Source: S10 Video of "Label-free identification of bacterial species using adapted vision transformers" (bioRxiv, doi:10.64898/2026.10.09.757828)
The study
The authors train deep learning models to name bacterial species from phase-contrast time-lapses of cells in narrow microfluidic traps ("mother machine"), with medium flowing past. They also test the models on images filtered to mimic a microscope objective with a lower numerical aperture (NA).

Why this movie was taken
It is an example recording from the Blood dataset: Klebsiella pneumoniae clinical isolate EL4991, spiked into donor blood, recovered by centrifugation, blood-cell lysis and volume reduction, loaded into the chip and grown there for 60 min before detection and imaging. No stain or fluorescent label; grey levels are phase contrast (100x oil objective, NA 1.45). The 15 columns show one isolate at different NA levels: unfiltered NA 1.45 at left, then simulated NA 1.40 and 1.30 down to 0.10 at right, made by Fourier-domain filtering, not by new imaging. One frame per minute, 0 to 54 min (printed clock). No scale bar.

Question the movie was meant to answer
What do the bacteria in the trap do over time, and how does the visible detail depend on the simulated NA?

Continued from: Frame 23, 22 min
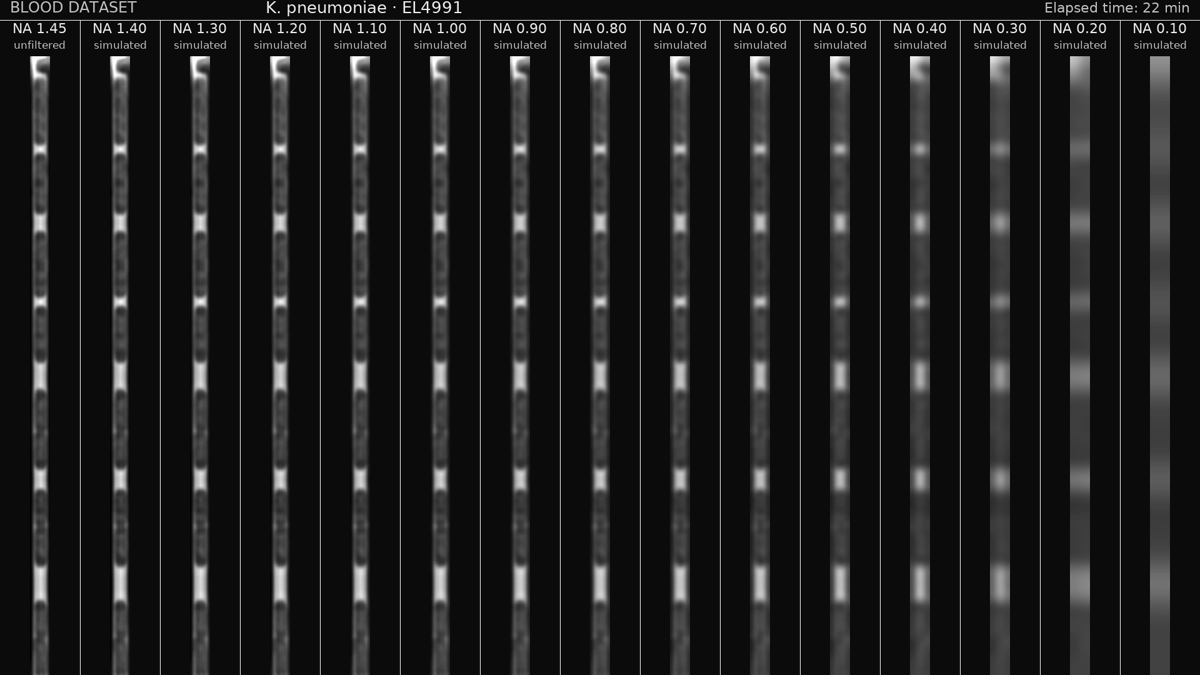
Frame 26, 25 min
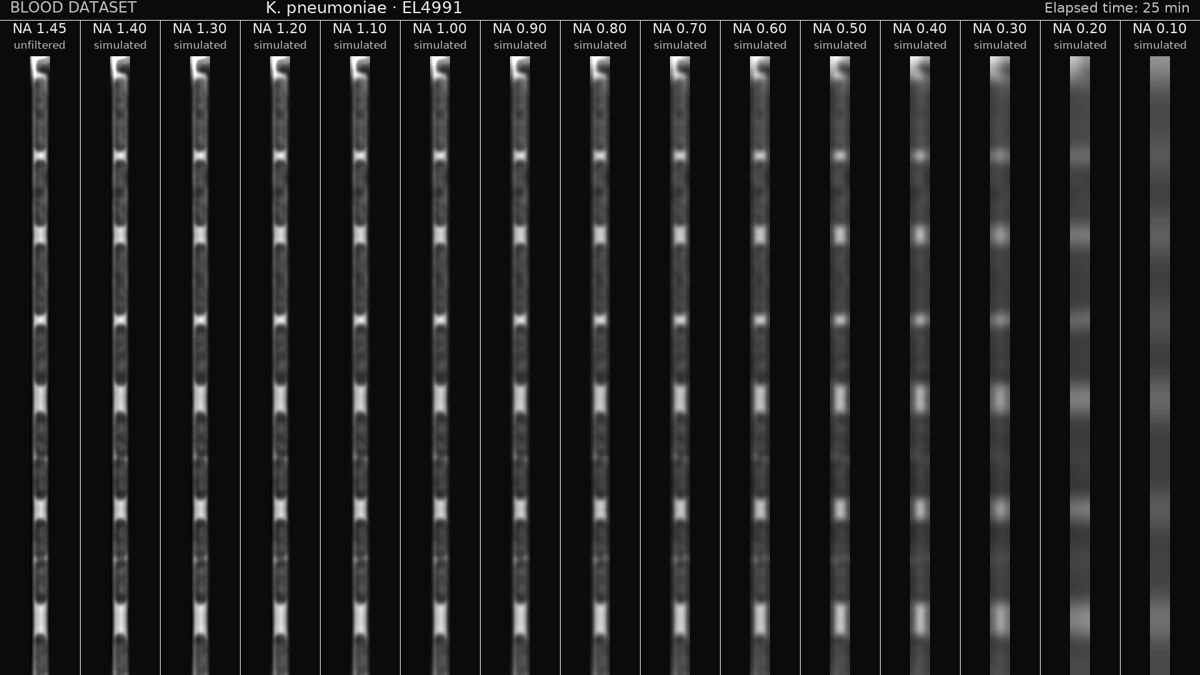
The third cell's daughters are advancing through their second septation nearly in step, while the whole file keeps growing. Their bands, now about 18 min after the sisters separated, have sharpened into thin lines close to midcell with bright notches at the envelope. The outer sister's line is slightly stronger, although it is the slightly shorter cell; both remain joined. If they repeat the roughly 14–15 min pacing of the first two founders, they should separate around 33–35 min.

The six rods fully in view lengthen by about 6–11% in three minutes, with the two septating cells among the fastest, so septum building is not visibly slowing elongation. The first two cells' daughters, 8–11 min old, show no convincing bands.

Growth explains essentially all of the outward movement, without another jump, and the outermost gap shortens slightly, again fitting leakage. The fourth cell's upper daughter is now mostly out of view, so its possible septum cannot be followed.

The maturing septa now remain faintly detectable at NA 0.50.

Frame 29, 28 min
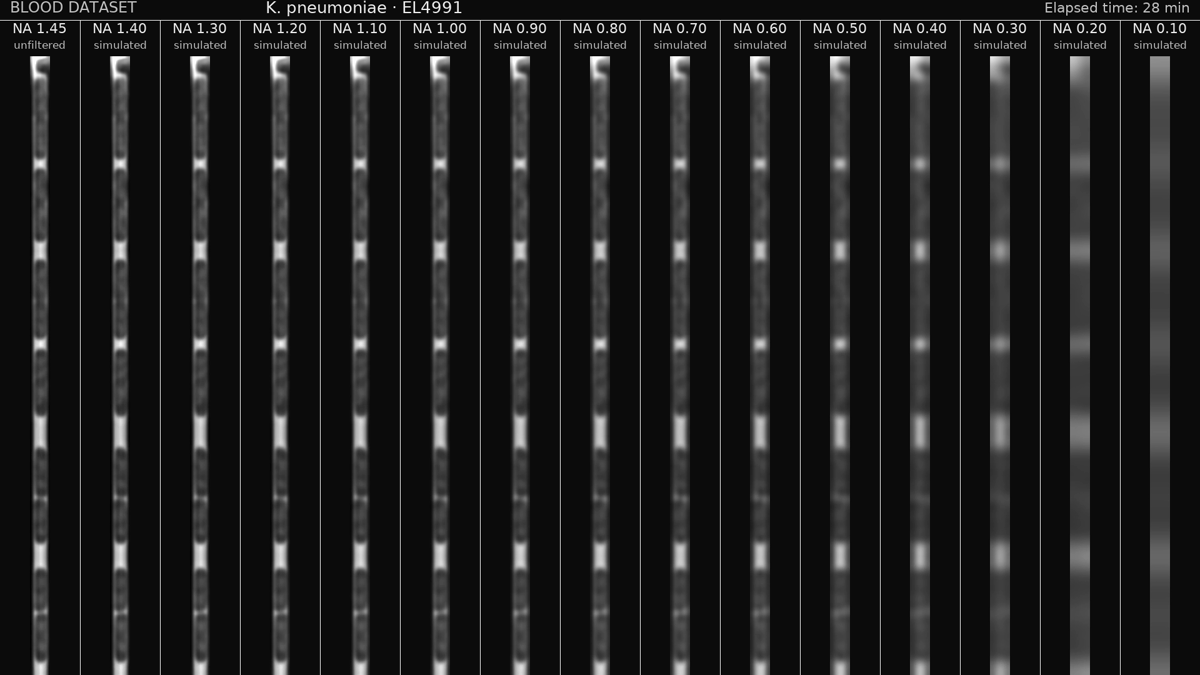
The third cell's daughters are nearing separation, still almost in step. Their septa, about 8–9 min after the first faint marks, are now bright full-width lines near midcell, but both cells remain joined. Both have grown about 10% since 25 min, so constriction still runs alongside elongation.

The second cell's longer upper daughter may be starting its own round. A faint mark sits at its midpoint at 27–28 min, about 10–11 min after birth, while the first cell's slightly older daughters show no clear band. If confirmed, cell size probably matters as well as age.

The fourth cell's upper daughter leaves view by 26 min. In that minute its neighbour moves about twice as far as in each later minute, mainly because the gaps either side of the inner septating sister widen and then hold. This repeat of the earlier exit-linked jumps strengthens the case that an exiting cell relieves resistance or draws on the file; growth supplies about three-quarters of the movement overall.

The maturing septa now remain faintly detectable at NA 0.40.

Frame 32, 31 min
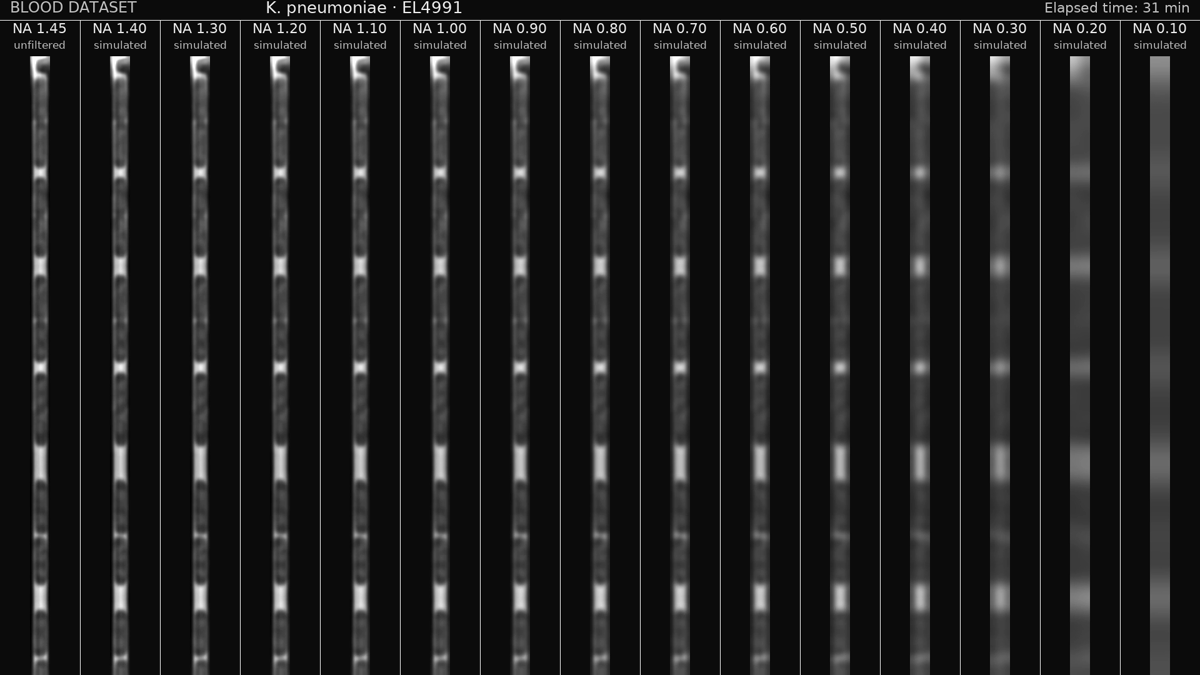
The third cell's daughters are still finishing their second division, and a new round has begun in the inner lineages. Both septating sisters keep thick, bright septa, the outer one stronger, yet neither has separated. The inner sister is still joined about 11–12 min after its first faint mark.

The second cell's upper daughter is now convincingly septating, as its midpoint mark has sharpened with notches at the envelope. By 31 min the first cell's upper daughter also shows a faint midpoint band, about 17 min after birth. Its notch started a minute or two later, at a length within about 10% of the other's, although it was some 4–5 min older then. Length therefore predicts the start better than age does here. In these inner pairs the longer sister is ahead, but in the third cell's pair the slightly shorter outer sister leads.

The five rods fully in view lengthen by about 7–11% in three minutes. This growth supplies roughly nine-tenths of the outward movement, which stays steady without a jump.

The mature inner septum remains faint at NA 0.40, while the younger bands fade near 0.60–0.50.

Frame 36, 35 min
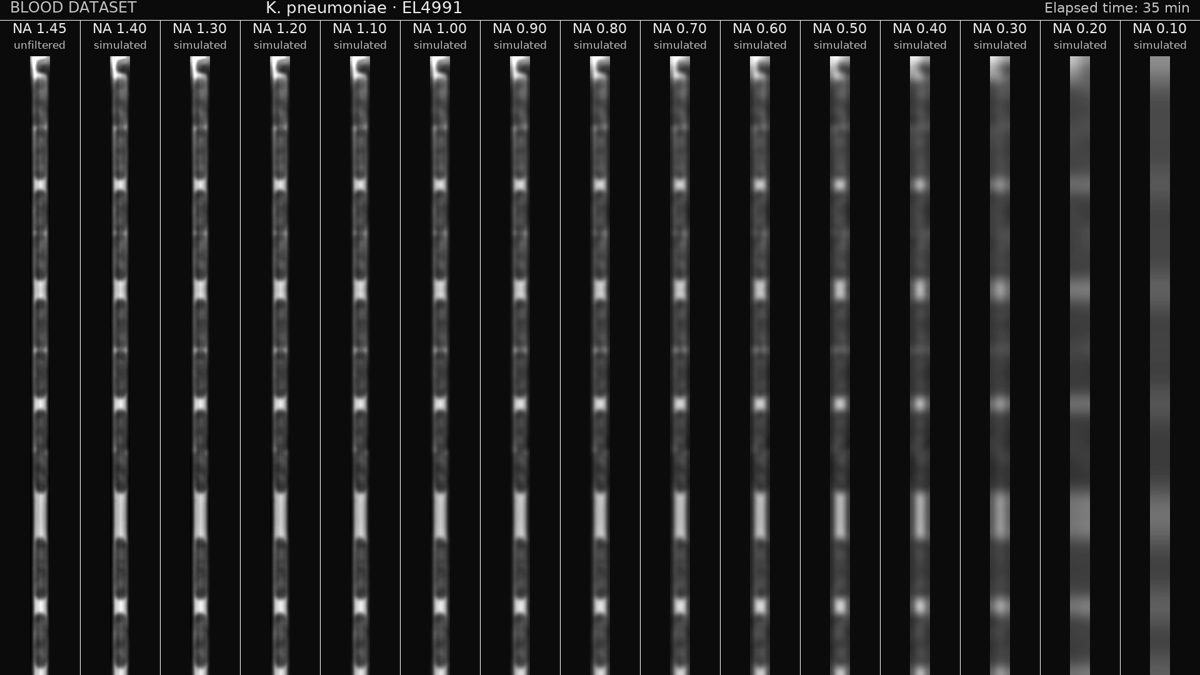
The third cell's inner daughter has now completed a second division, while all four rods farther in have entered septation. That daughter is still joined by a thick septum at 33 min, but a full-width gap separates nearly equal cells at 34 min. This is about 27 min after its birth and 14–15 min after its first faint mark, the same septation time as the second founder, so constriction seems to run at a fairly constant pace.

The septa of the first and second cells' upper daughters sharpen. Their shorter sisters follow, with a clear midpoint line in the first pair and a faint, provisional mark in the second. These four rods lengthen by about 13–16% in four minutes, a doubling time still near 20–23 min.

The outer septating sister leaves by 32 min, too fast for growth alone, so its division is unseen. Its neighbour also jumps, then barely advances in the next minute, again suggesting transient, leaky coupling to outflow.

The completed separation shows at NA 0.30 and faintly at 0.20, whereas the new septa are lost at higher NA.

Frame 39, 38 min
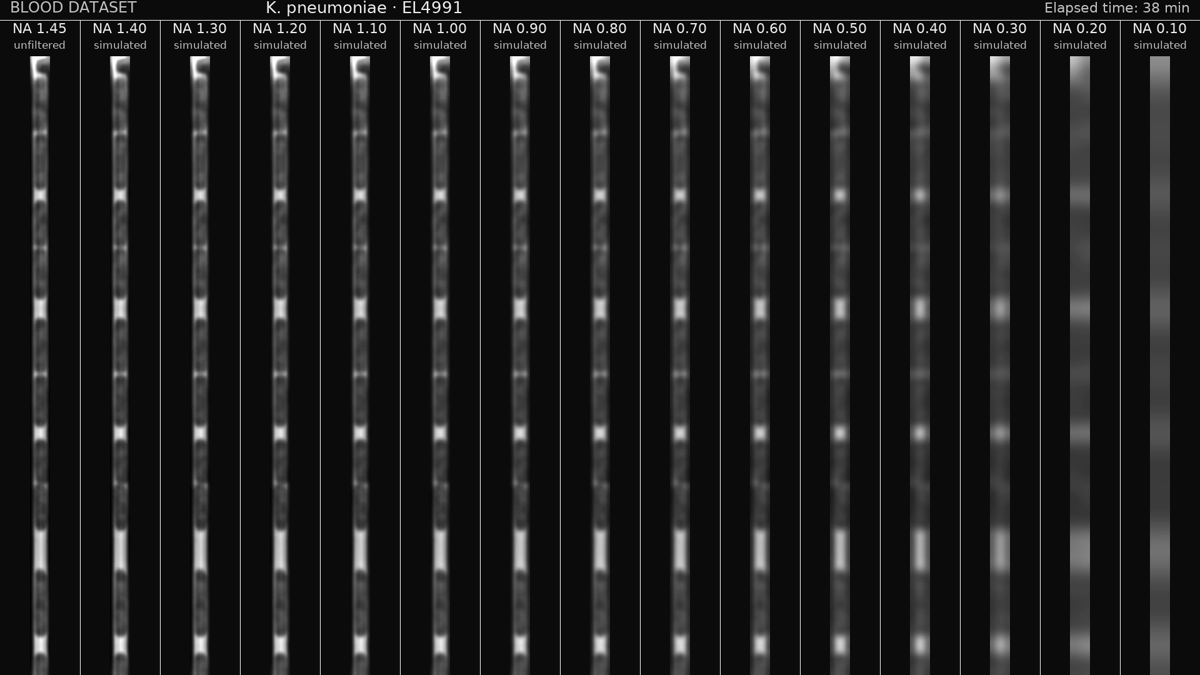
All four inner rods are now constricting together while the file keeps growing, and no cell separates. The faint mark in the second cell's lower daughter was a real septum: it stays at midcell and sharpens into bright notches at the envelope, slightly tilted, about 21 min after birth. Its longer sister remains ahead, with the thickest septum, about 10–11 min after its first mark, and is probably next to divide. The first cell's daughters also have stronger full-width lines but remain joined.

The four septating rods each lengthen by about 9% in three minutes, a doubling time near 24 min. The third cell's newest inner daughter grows similarly, with no convincing midcell band 4 min after separation. Growth explains essentially all of the outward movement, which is steady and carries the lowest rod partly out of view. The longest gap shortens while others widen slightly, again fitting leakage of medium past the cells.

The strongest septum is now faintly detectable at NA 0.40; the youngest is lost at higher NA.

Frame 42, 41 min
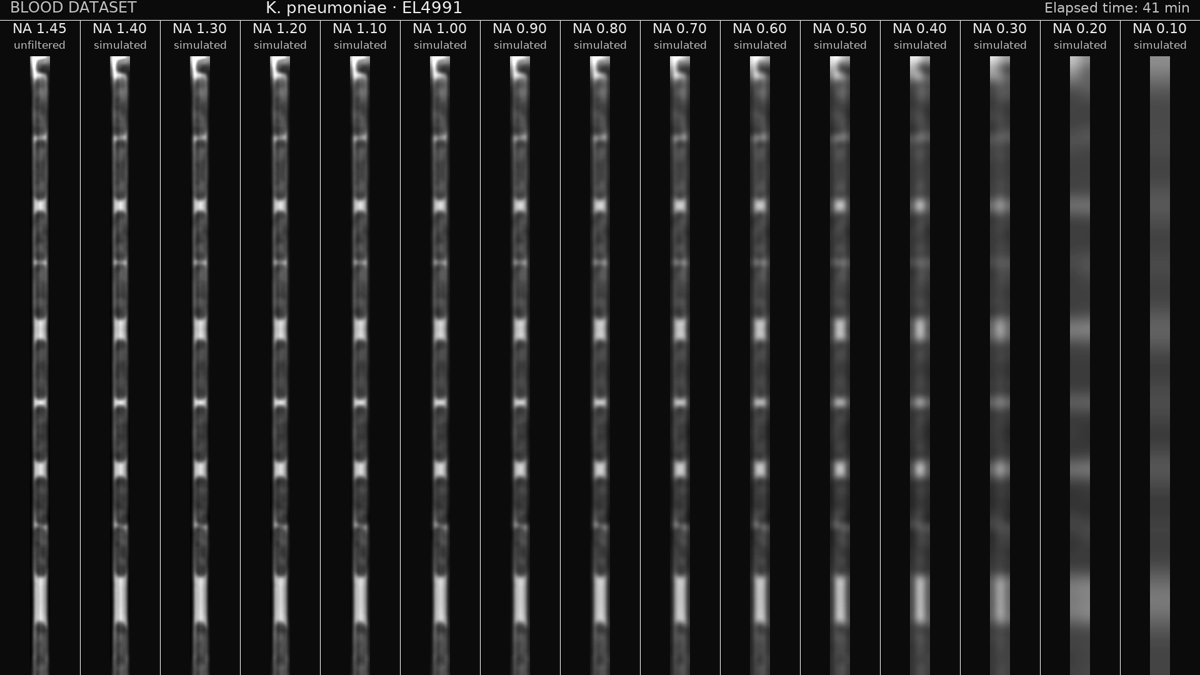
The second cell's longer daughter has now divided, the first of the four inner rods to separate, as its lead in septation predicted. Its septum is still a thick line at 40 min and a narrow, clear gap between rounded poles by 41 min. This is about 24 min after birth, close to one mass doubling, and 13–14 min after its first faint mark. That again fits septation of about a quarter of an hour followed by a fast final split. The upper daughter is slightly longer.

The other three stay joined. Their septa persist near midcell, with the second cell's shorter daughter's tilted septum strengthening. These rods lengthen by roughly 10%, so late constriction has not slowed growth, which supplies about three-quarters of their outward movement; the new gap supplies most of the rest.

The lowest rod leaves view by 39 min. The long gap lengthens mostly in that minute and then nearly holds, a milder version of the earlier exit-linked jumps.

The new separation shows at NA 0.30 and faintly at 0.20.

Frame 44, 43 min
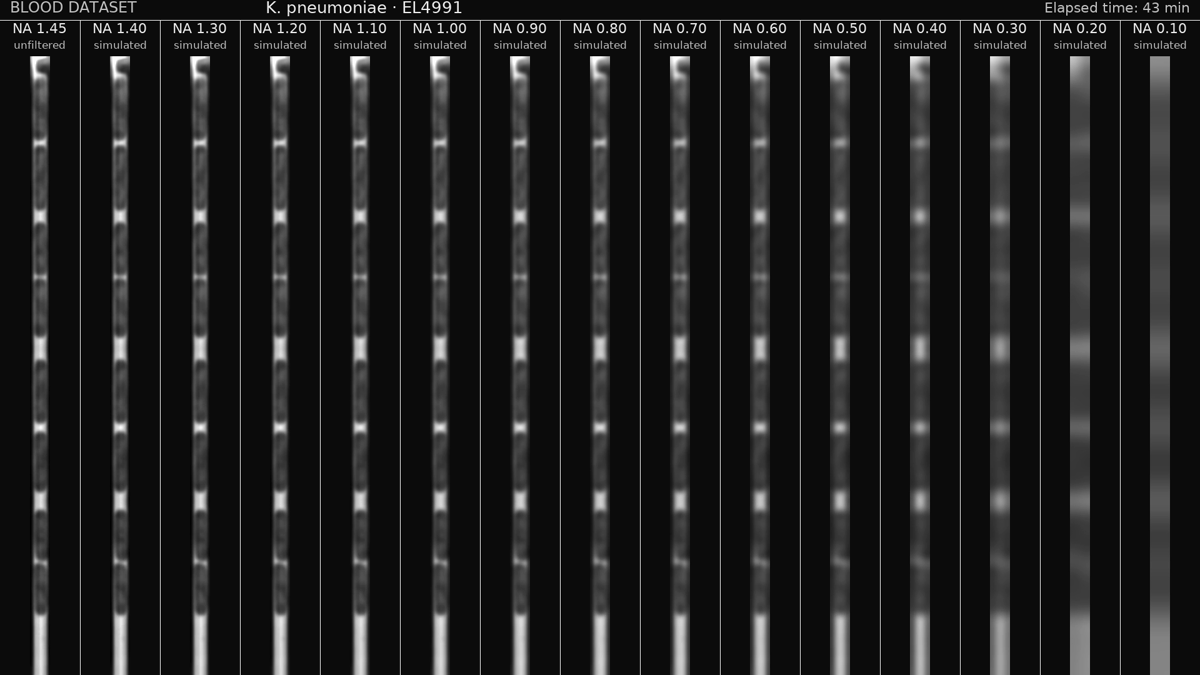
The first cell's upper daughter has now divided, about 29 min after birth and 14–15 min after its first faint envelope notch. Its septum is still a thin line at 42 min, but by 43 min it is a bright band about twice as thick between two nearly equal halves with rounded ends. The final split is again fast, even though this is the innermost cell. The shorter sisters in both pairs remain joined, so the longer cell still leads within each.

All five fully visible units lengthen by roughly 5–8% in two minutes, supplying about two-thirds of the outward movement. The third cell's last visible descendant leaves between 42 and 43 min, faster than its previous drift. Its neighbour also speeds up in that minute as the gap behind it widens, again consistent with weak coupling to outflow. Only the first two founders' descendants remain in view.

The separating site now shows faintly at NA 0.30, whereas the joined sisters' septa fade near 0.40.

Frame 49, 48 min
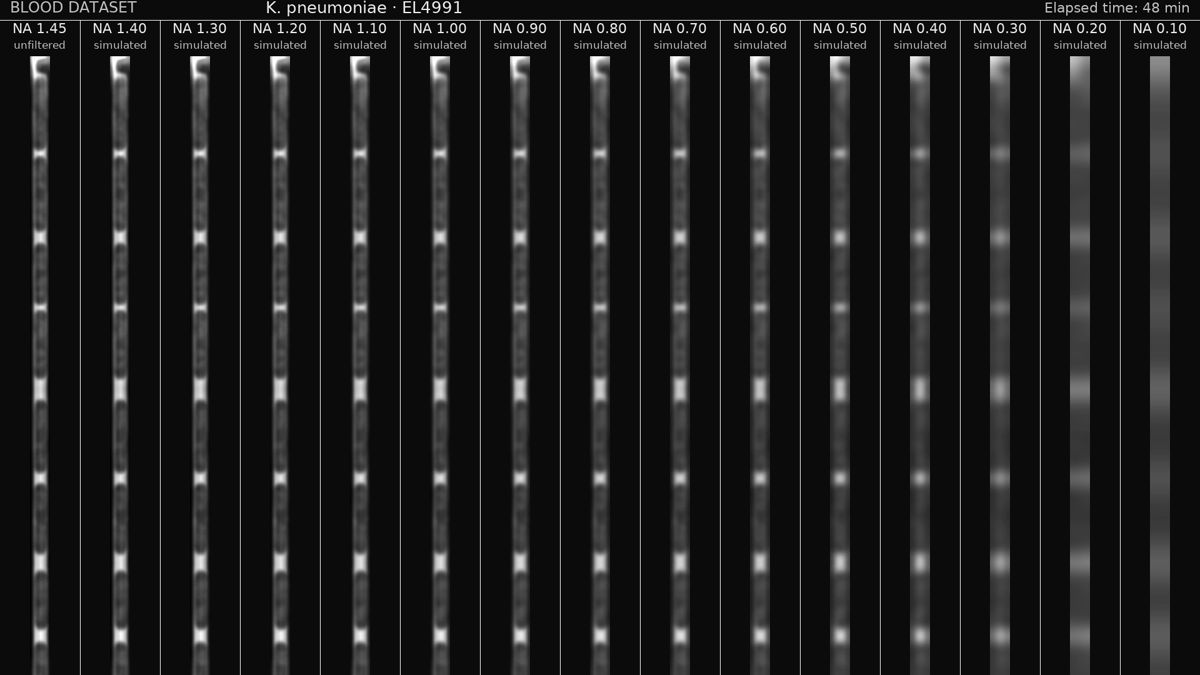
The shorter sisters have caught up, so all four granddaughter rods of the first two founders have now divided. The second cell's shorter daughter keeps its tilted septum at 44 min and shows a full-width gap by 45, about 28 min after birth. The first cell's is still joined by a thin line at 45 min and opens a narrow gap by 46, about 32 min after birth. Each divides 3–4 min after its longer sister, slightly shorter but having added about the same length since birth. That pattern fits an adder, as known in E. coli (PMC6890467), though four cells cannot prove it.

The splits themselves are abrupt in both lineages. What differs is the opening: the two gaps in the first cell's lineage barely widen afterwards, whereas the outer one reaches nearly a cell's width within a minute or two. Inner cells must shift more neighbours to part, which may slow their visible opening.

The rods lengthen by roughly 13–20% in five minutes, and growth explains about nine-tenths of the steady outward movement. The newborns show no convincing septa.

The outer new gap shows faintly at NA 0.20; the inner is clearer at 0.30.

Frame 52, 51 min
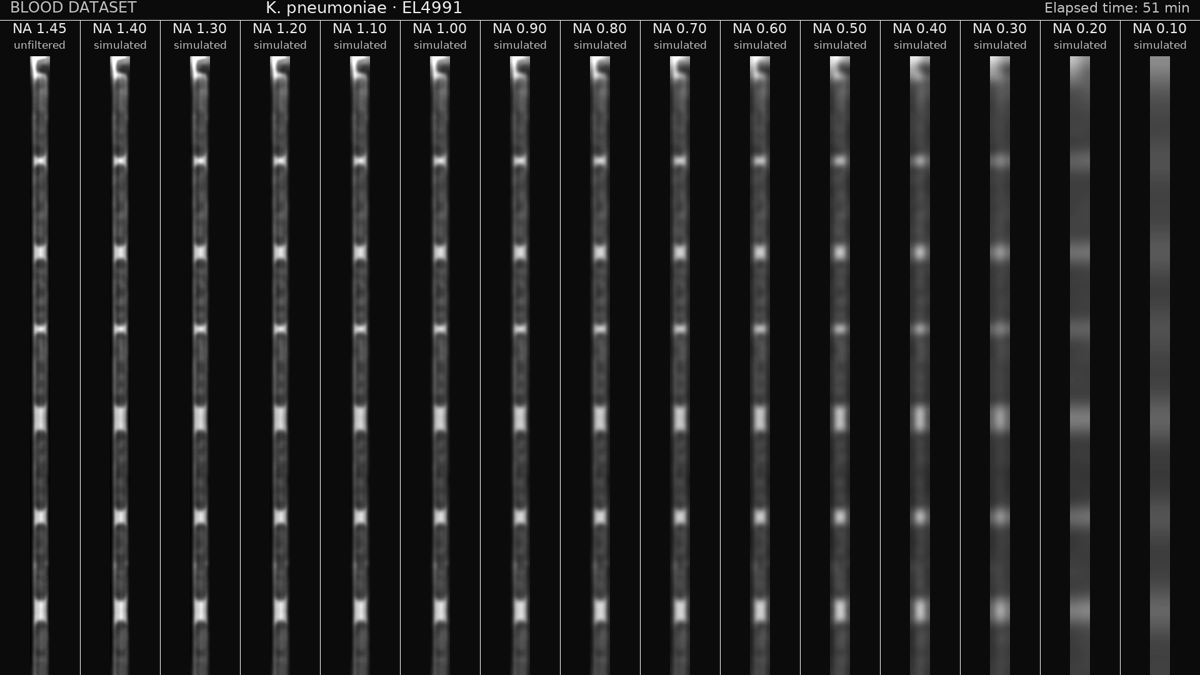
The file is mainly in a growth phase between divisions, but the next round of septation may be starting in the second cell's lineage. The six rods that stay fully in view each lengthen by about 9–11% in three minutes, a doubling time near 20 min, and none separates. One outer rod, born at 41 min, shows a faint midpoint mark with small bright notches at the envelope by 50–51 min, about 9–10 min after birth. This is probably an early septum, still provisional. Its sister is at least as long but has no clear band, so if the mark persists, the longer sister does not always lead, as already seen in the third cell's daughters.

The lowest rod leaves view after 49 min. Its neighbours move fastest between 49 and 50 min as two wide gaps lengthen, then slow, again consistent with leaky coupling to an exiting cell. Growth still supplies roughly nine-tenths of the movement.

The completed separations remain visible at NA 0.30, whereas the faint midpoint mark is lost at much higher NA.

